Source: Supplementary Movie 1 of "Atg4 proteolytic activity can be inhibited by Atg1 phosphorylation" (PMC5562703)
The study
The authors work with budding yeast (Saccharomyces cerevisiae). Atg4 trims newly made Atg8 so that it can be attached to a membrane lipid, and also cuts Atg8 off that lipid. They ask whether the kinase Atg1 regulates Atg4, comparing normal Atg4 with versions altered at serine 307.

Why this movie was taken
It is the normal-Atg4 reference (strain RGY306) for two companion movies of the mutants S307A and S307D. Cells make GFP-Atg8ΔR, an Atg8 already lacking its last arginine, so it does not need Atg4's first cut. They were nitrogen-starved in SD-N for 30 min; CMAC dye was added 10 min before imaging. Panels, left to right: CMAC (blue, vacuoles), GFP-Atg8ΔR (green), overlay. In the opening frame the overlay does not match the other two panels, so they may be out of step there. Six focal planes 0.30 µm apart were taken every 30 s and deconvolved. No clock or scale bar is visible in the frames supplied.

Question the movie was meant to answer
Where is the GFP-Atg8ΔR signal relative to the vacuoles, and how does it change over time, in starved cells with normal Atg4?

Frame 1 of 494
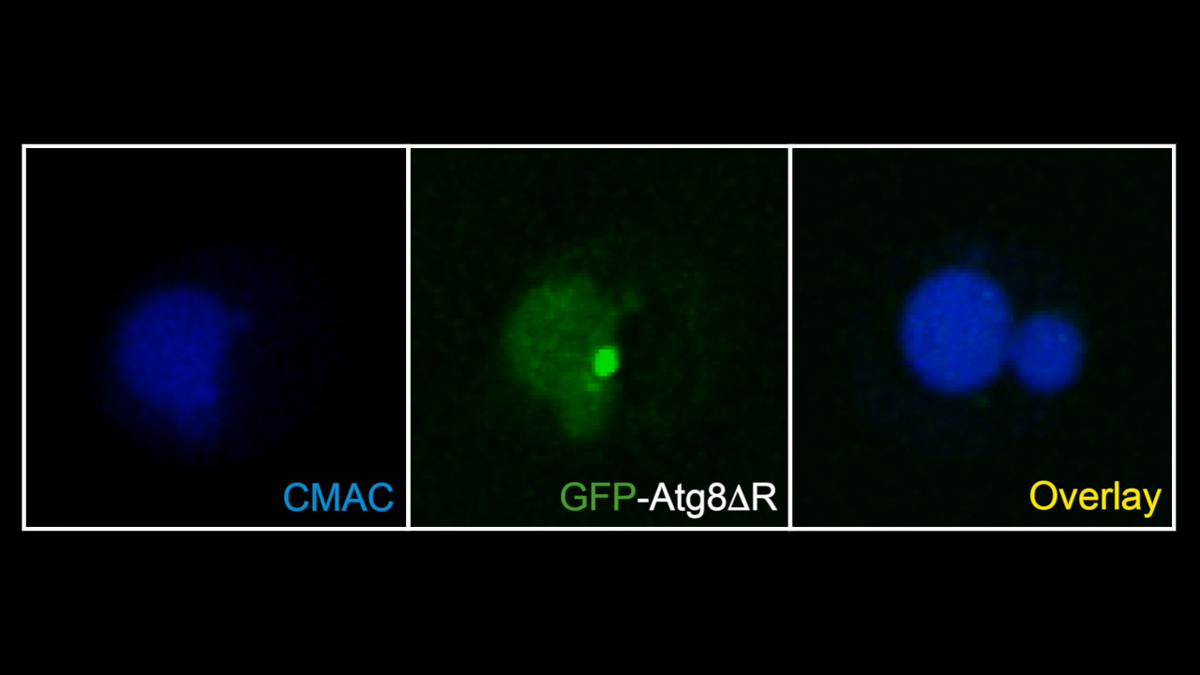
A nitrogen-starved yeast cell recycles its own cytoplasm by building autophagosomes beside the vacuole, its degradative compartment. Atg8, attached to phosphatidylethanolamine, coats the growing phagophore; Atg8 on the inner face is carried into the vacuole when the finished autophagosome fuses, while Atg4 cuts it from the outer face for reuse. Because Atg8ΔR skips Atg4's first cut, this cell probes the second one: when and where Atg4 releases Atg8 from membrane. Earlier work suggests that release must be held back while the phagophore grows, and the study asks whether Atg1 does this through serine 307. With normal Atg4, a site should gain Atg8, then lose it.

Autophagy already appears to be under way. One intense GFP-Atg8ΔR punctum sits at the edge of the CMAC-stained vacuole, where the assembly site normally lies, though a single frame cannot tell an early site from a phagophore or a closed autophagosome. Fainter GFP fills much the same lobed outline as CMAC, while the surrounding cytoplasm is dim. This probably is GFP left in the lumen by earlier deliveries, since GFP resists vacuolar proteases, although dye bleed-through could contribute. The overlay shows two round vacuoles and no punctum, so I leave it out of this reading.

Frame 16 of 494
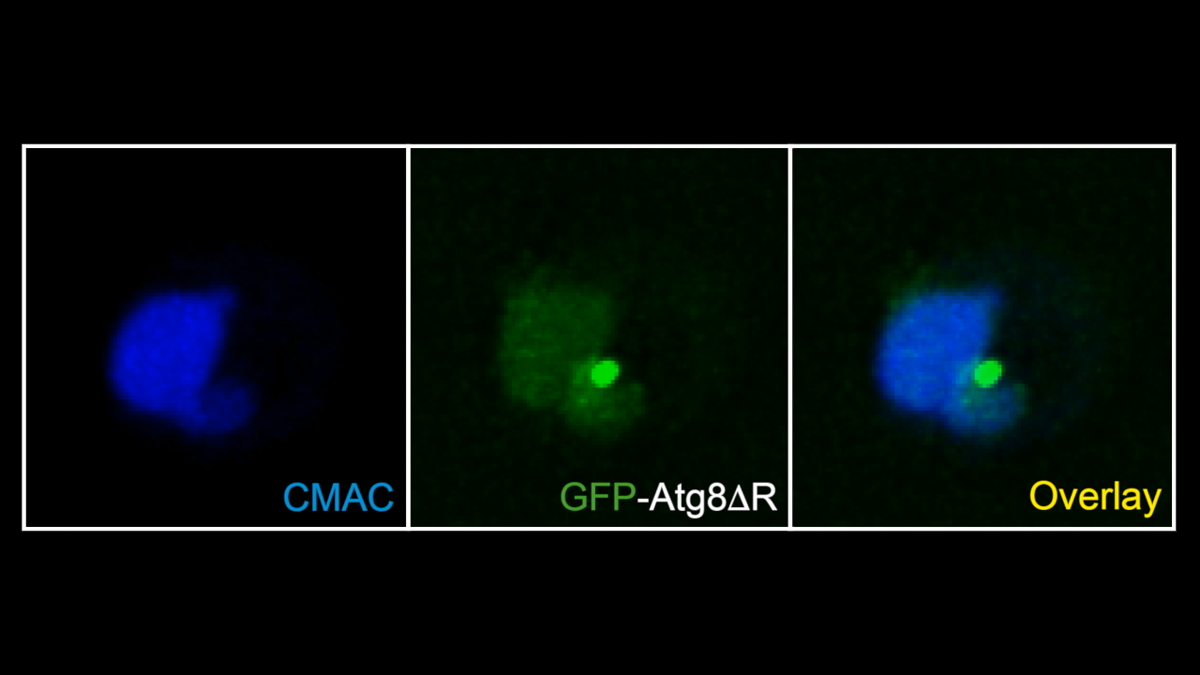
Atg8 stays concentrated at one site beside the vacuole, so neither release by Atg4 nor delivery into the lumen has emptied it. The GFP-Atg8ΔR punctum, probably the same one, is still compact and intense. With the overlay now in step, it sits in the cleft between the main vacuole and a smaller lobe, touching the CMAC-stained lumen but mostly outside it. This fits an assembly site or phagophore held at the vacuole, though an autophagosome that has closed but not yet fused would look similar. The spot is too bright to judge whether Atg8 is still being added.

The vacuole has reshaped, its tapered lower part now a rounder lobe, perhaps through membrane remodelling or simply turning. That lobe holds less CMAC than the main vacuole, yet its diffuse GFP is at least as strong. Dye bleed-through therefore explains the vacuolar GFP less well, favouring GFP left by earlier deliveries.

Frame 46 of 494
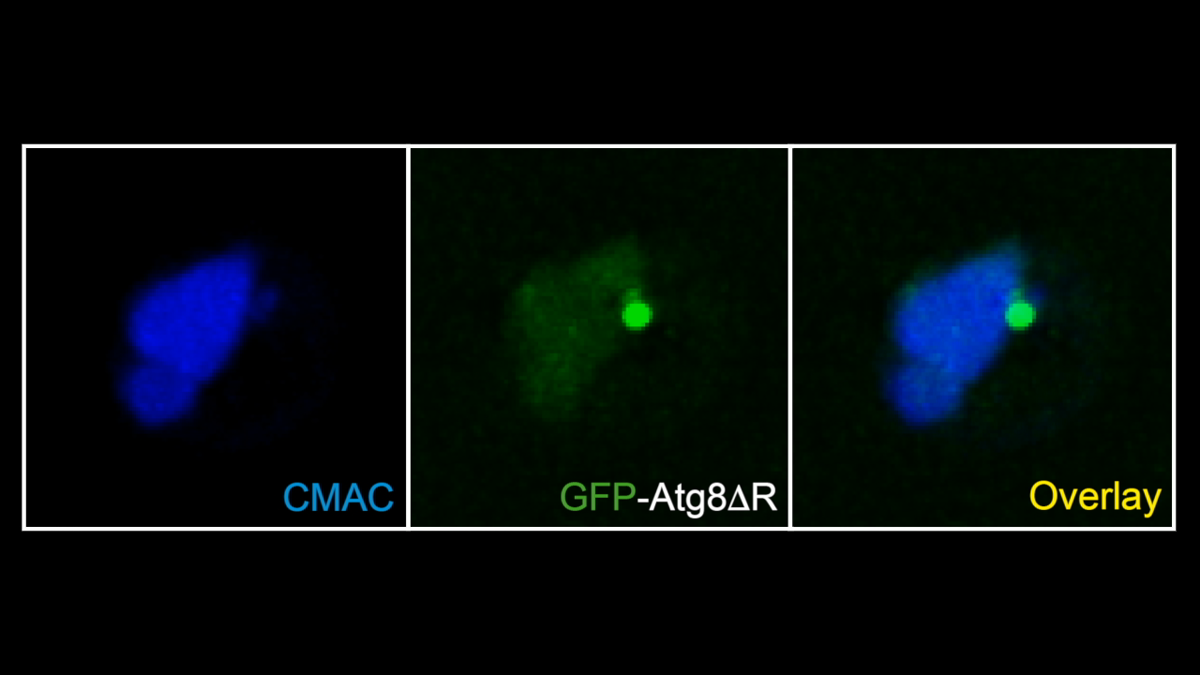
The Atg8-bearing structure stays docked to the vacuole but does not stay at one place on it, so the link seems able to slide or be re-formed as the vacuole reshapes. The GFP-Atg8ΔR punctum, probably the same one, has left the cleft beside the smaller lobe and now touches the opposite end of the main vacuole. The lobe has shifted the other way, so in-plane turning of the whole cell cannot explain the separation; remodelling or tumbling of the vacuole could.

The punctum remains compact and saturated, mostly outside the CMAC-filled lumen, with no sign yet of net Atg8 release or delivery. A small CMAC-positive body now lies beside it, perhaps a vacuolar fragment or an out-of-plane protrusion of the main vacuole.

The lobe's CMAC and GFP now resemble the main vacuole's more closely. Their contents may have mixed, or a different part of the vacuole may be in view, so my earlier lobe-based argument against bleed-through is weaker.

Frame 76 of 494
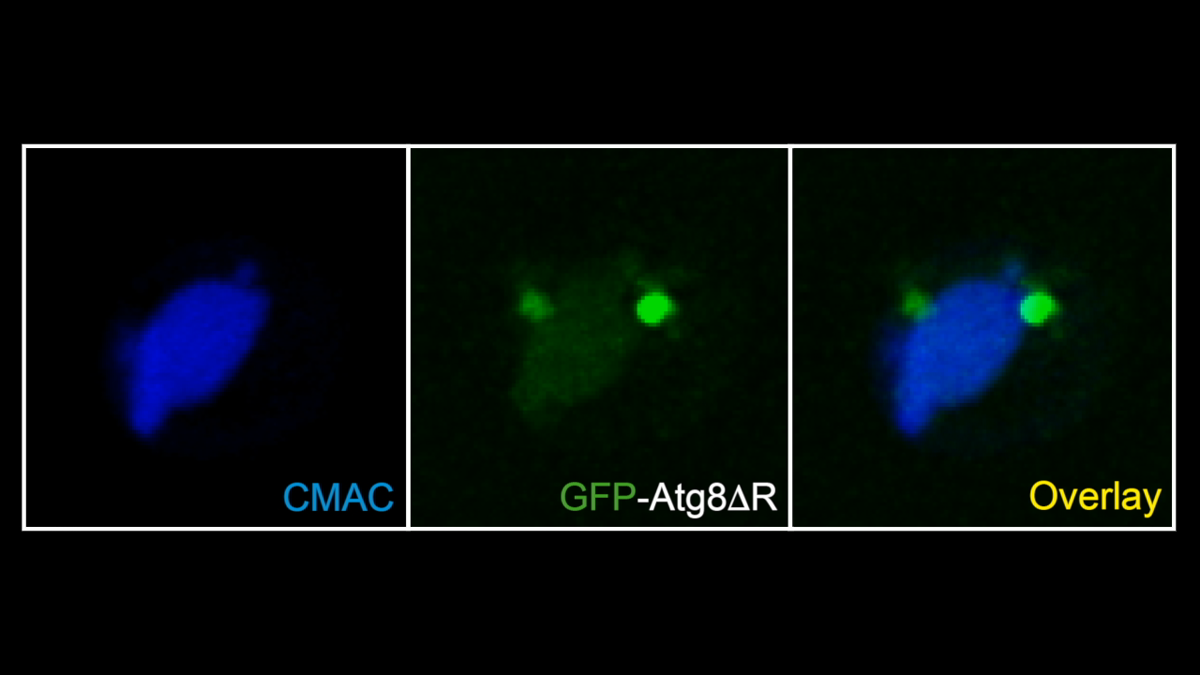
The cell is loading more Atg8 onto its main site beside the vacuole, and a second Atg8-bearing structure now shows on the opposite flank. The original GFP-Atg8ΔR punctum has enlarged, and its total signal has risen by roughly a third in one minute even though diffuse lumenal GFP has dimmed a little. With a saturated core this probably understates the gain. Lipidation outpacing Atg4 release on a growing phagophore would look like this, though better focus could contribute. The punctum stays against the vacuole, so there is no sign of delivery.

The second punctum is much fainter and slightly overlaps the edge of the CMAC-stained lumen. A weak speck lay near the same flank half a minute earlier, just inside the vacuole outline, so it may be a young site gaining lipidated Atg8. However, the six planes span only about 1.5 µm, so an older structure could equally have moved into view. Yeast usually have one main assembly site, so one of the two could also be a closed autophagosome waiting to fuse.

The main punctum has shifted relative to the small CMAC-positive body, so the two are probably not firmly joined. The vacuole's separate round lobe is no longer distinct, through fusion, reshaping or turning out of the imaged planes.

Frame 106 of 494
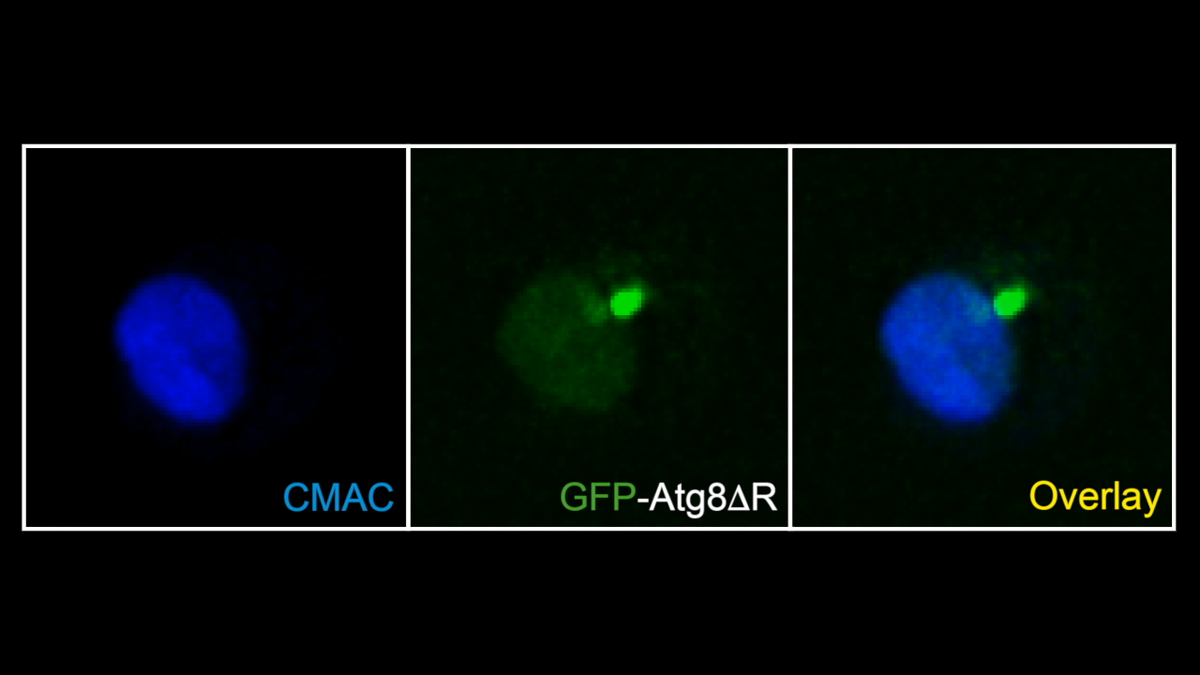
The main Atg8-bearing structure has passed from gaining Atg8 to losing it, still docked against the vacuole. The GFP-Atg8ΔR punctum first enlarged further, to nearly twice its opening total. It then lost about a fifth within 30 s and became smaller and elongated, pointing away from the vacuole. Lumenal GFP held steady during that loss, so bleaching explains little of it. Atg4 release beginning to outrun lipidation would fit, but one step could also be a phagophore seen from another angle or leaving best focus; its core is still saturated.

The fainter structure has left its flank site. A small weak speck next appeared well inside the vacuole outline, and a weak GFP-Atg8ΔR patch now overlaps the CMAC-stained margin beside the main punctum. These may be one structure crossing the vacuole's surface toward the main site, but the speck was much weaker than the flank structure, so delivery, release by Atg4 or separate structures remain possible. Without a clear rise in lumenal GFP, I cannot call this a completed autophagosome.

The vacuole has become a compact oval and its small CMAC body is no longer visible. A notched lobe reappeared before this rounding, so the lobe's earlier disappearance was probably not permanent fusion; brighter and dimmer CMAC zones suggest lobes now overlap.

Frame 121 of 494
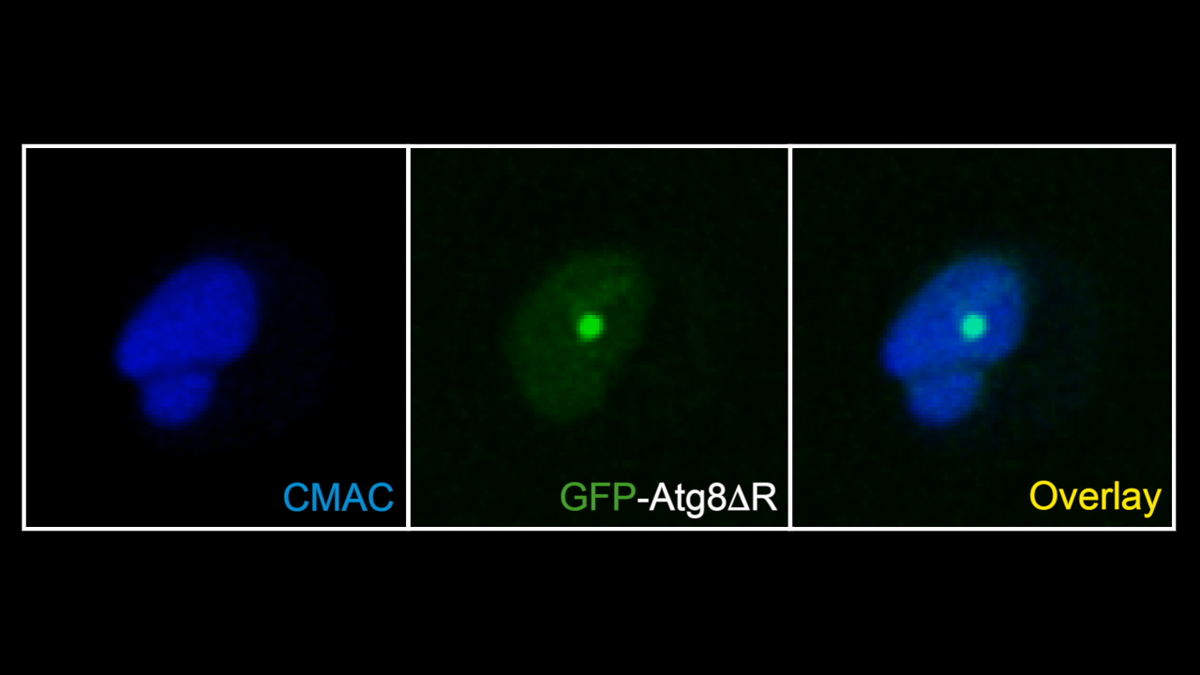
The cell has lost about half of the Atg8 its main site held a minute earlier, and the Atg8-bearing structure has either been delivered into the vacuole or moved over or under it; this frame cannot separate the two. No GFP-Atg8ΔR punctum remains at the vacuole's outer edge. Instead, one smaller, rounder spot lies well inside the outline of the main CMAC-stained lobe. It is most likely the former main punctum, since the patch beside that was much fainter. Diffuse lumenal GFP is nearly unchanged over the same minute, so bleaching cannot account for the loss.

If the outer membrane has fused, this spot would be an autophagic body carrying Atg8 from the inner face, and the smaller signal would fit Atg4 having stripped the outer face. However, lumenal GFP has not clearly risen, and CMAC shows no gap at the spot, so a structure docked on the vacuole's upper or lower surface, still losing Atg8 to Atg4 or partly out of focus, fits equally well. Dispersal into the lumen would favour delivery; return to the rim would favour docking.

The vacuole again shows two lobes with a dim seam between them, supporting the view that they had only overlapped.

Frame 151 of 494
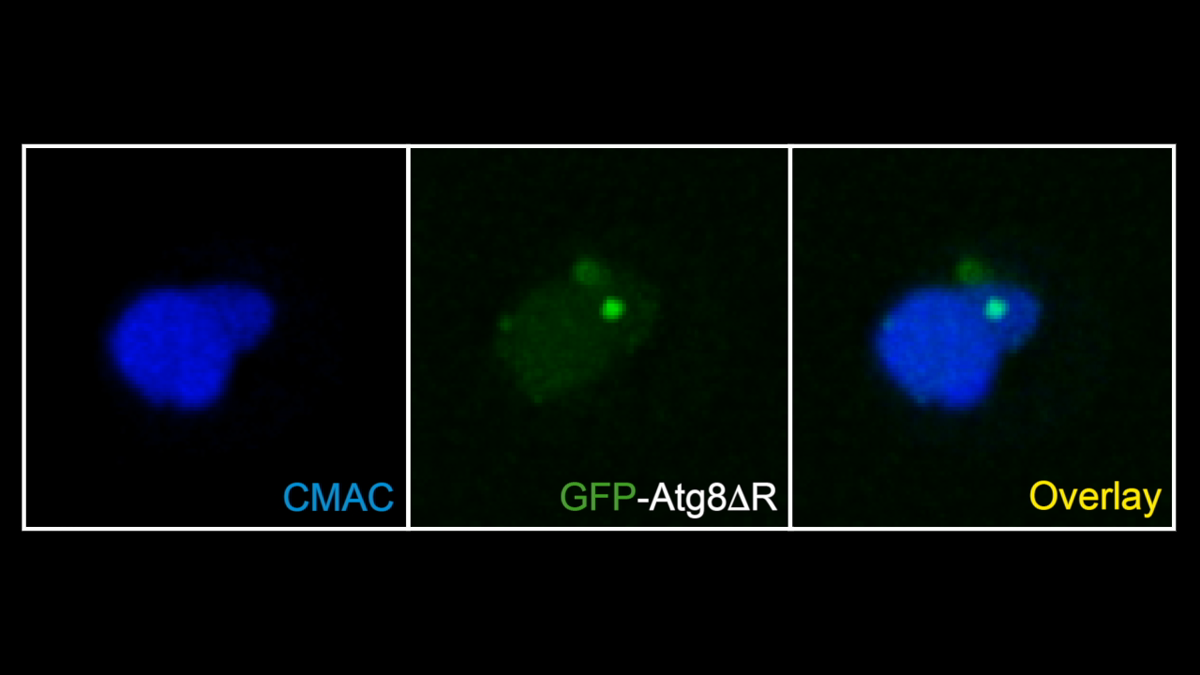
The Atg8-bearing structure seems to have stayed docked on the vacuole rather than entering it. During this interval a bright GFP-Atg8ΔR punctum sat on the outer rim, then again overlapped the CMAC-stained area, near the junction of the main vacuole and a dimmer lobe. If it is one structure throughout, this return to the rim makes delivery the weaker reading of the earlier inside position.

The cell now also carries a larger, much dimmer round Atg8 structure just outside the vacuole, with a hint of a paler centre. It is probably an expanded phagophore or an autophagosome, with Atg8 spread over more membrane. The bright punctum has lost nearly half of its signal since it sat on the rim, and the dim structure holds roughly the missing amount. A split or spreading of Atg8 from the bright site therefore fits better than simple release by Atg4, but the separation was not seen and a structure arriving from another plane remains possible. A faint speck on the far flank is too weak to interpret. Lumenal GFP has not clearly risen.

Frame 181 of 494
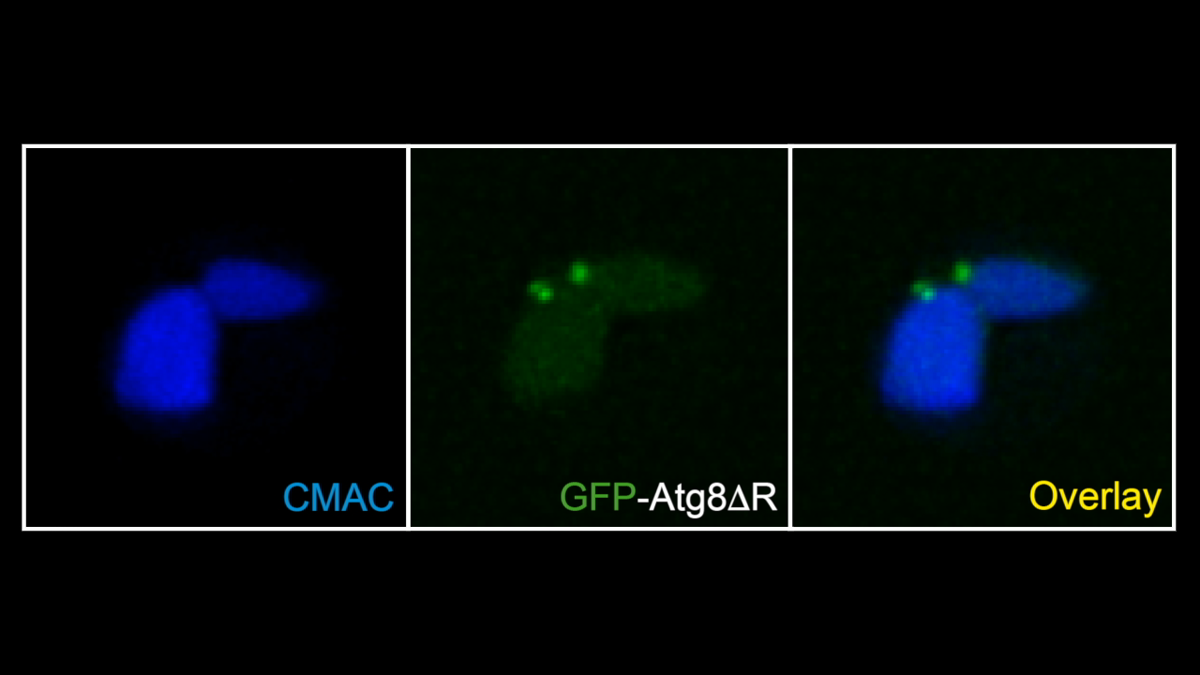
The cell now spreads Atg8 over several smaller structures around the vacuole instead of one dominant site. The GFP-Atg8ΔR speck on the far flank first brightened, so it was a real structure, while the bright punctum became a dimmer, elongated patch at the lobe junction. Now one punctum sits outside the cleft between the lobes and a close pair sits at the tip of the main vacuole. The pair may be the flank structure moved along the rim, a divided site or two sides of one cup-shaped phagophore; continuity was not resolved.

The large, dim Atg8 structure is no longer distinct. Fusion, Atg4 release, merging with the junction patch or loss of focus could explain this; lumenal GFP has not risen to favour delivery. The remaining spots are less intense than the former punctum, suggesting Atg8 loss or redistribution, though bleaching could contribute.

The vacuole has opened into two lobes. The dimmer-CMAC lobe again holds at least as much GFP as the brighter one, reviving the argument against bleed-through.

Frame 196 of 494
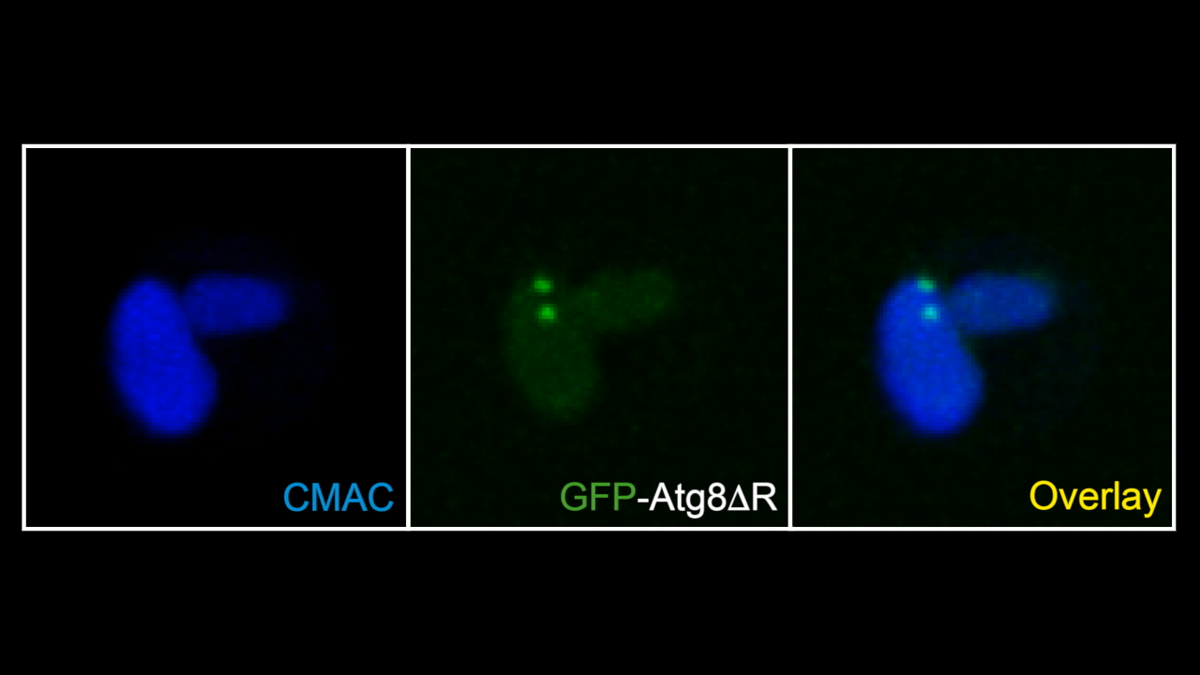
The cell keeps Atg8 concentrated in at least two compact structures, and neither Atg4 release nor delivery has visibly emptied them. One GFP-Atg8ΔR punctum stays at the tip of the main vacuole, where the close pair was. The other now lies well inside the outline of the CMAC-stained main vacuole, and the site outside the cleft between the lobes is empty. The inner spot could be the cleft structure relocated or one member of the separated pair; if the latter, the cleft structure was lost or left the imaged planes.

The inner spot could be an autophagic body in the lumen. Docking on the vacuole's upper or lower surface remains at least as likely, because the spot is compact, lumenal GFP has not clearly risen, and this cell's earlier inside position was followed by a return to the rim. The main vacuole has also lengthened and the smaller lobe has shifted along its side, so reshaping or turning could bring vacuole beneath a docked structure without fusion.

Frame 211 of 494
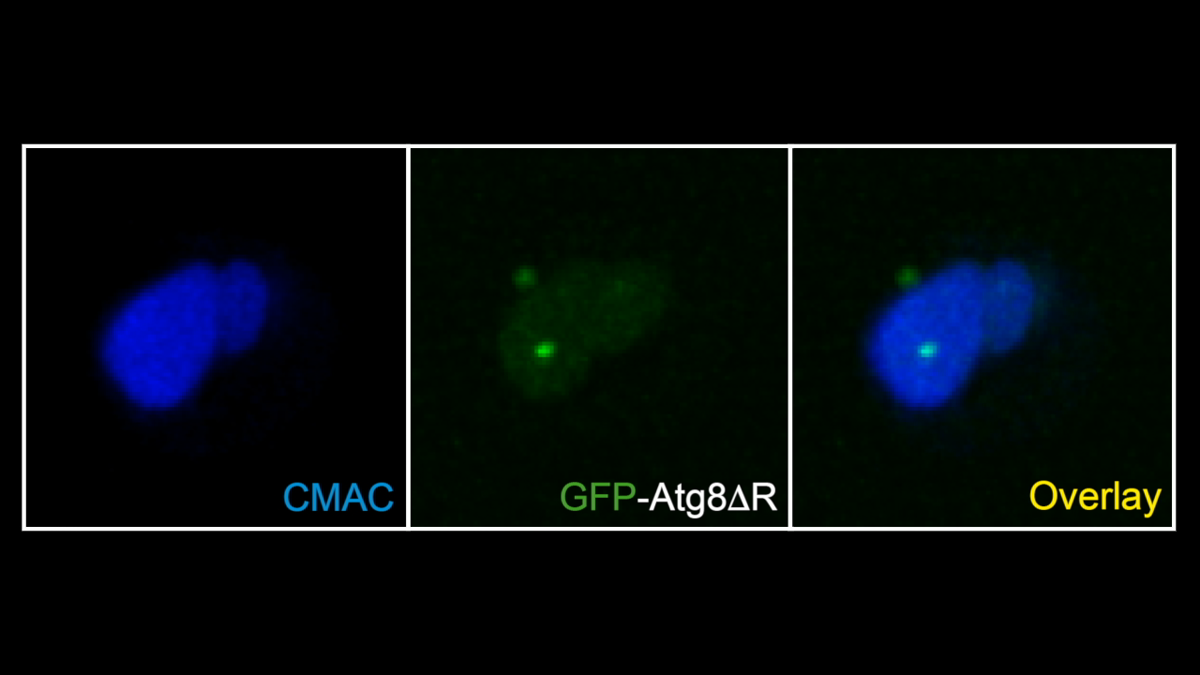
The cell now shows two different Atg8-bearing forms: a compact, intense GFP-Atg8ΔR punctum within the outline of the CMAC-stained main vacuole, and a larger, dimmer round structure just outside its rim. The round one resembles the dim structure seen earlier, though it is smaller, and is probably an expanded phagophore or an autophagosome. It could have grown from the tip punctum, spreading Atg8 over more membrane or losing some to Atg4, but a structure coming into the imaged planes would look the same.

The compact punctum lies well inside the vacuole outline, about as far from the edge as the first inside spot, the one that was followed by a spot on the rim. That is compatible with an autophagic body, but it has neither dispersed nor left a visible gap in CMAC, and docking above or below the vacuole still fits. Lumenal GFP has not clearly risen, so delivery remains unproven.

The main vacuole has tilted and broadened, while the dimmer lobe now appears shorter and pressed against it, probably through turning or reshaping. This moving vacuole surface makes the identity of each punctum uncertain.

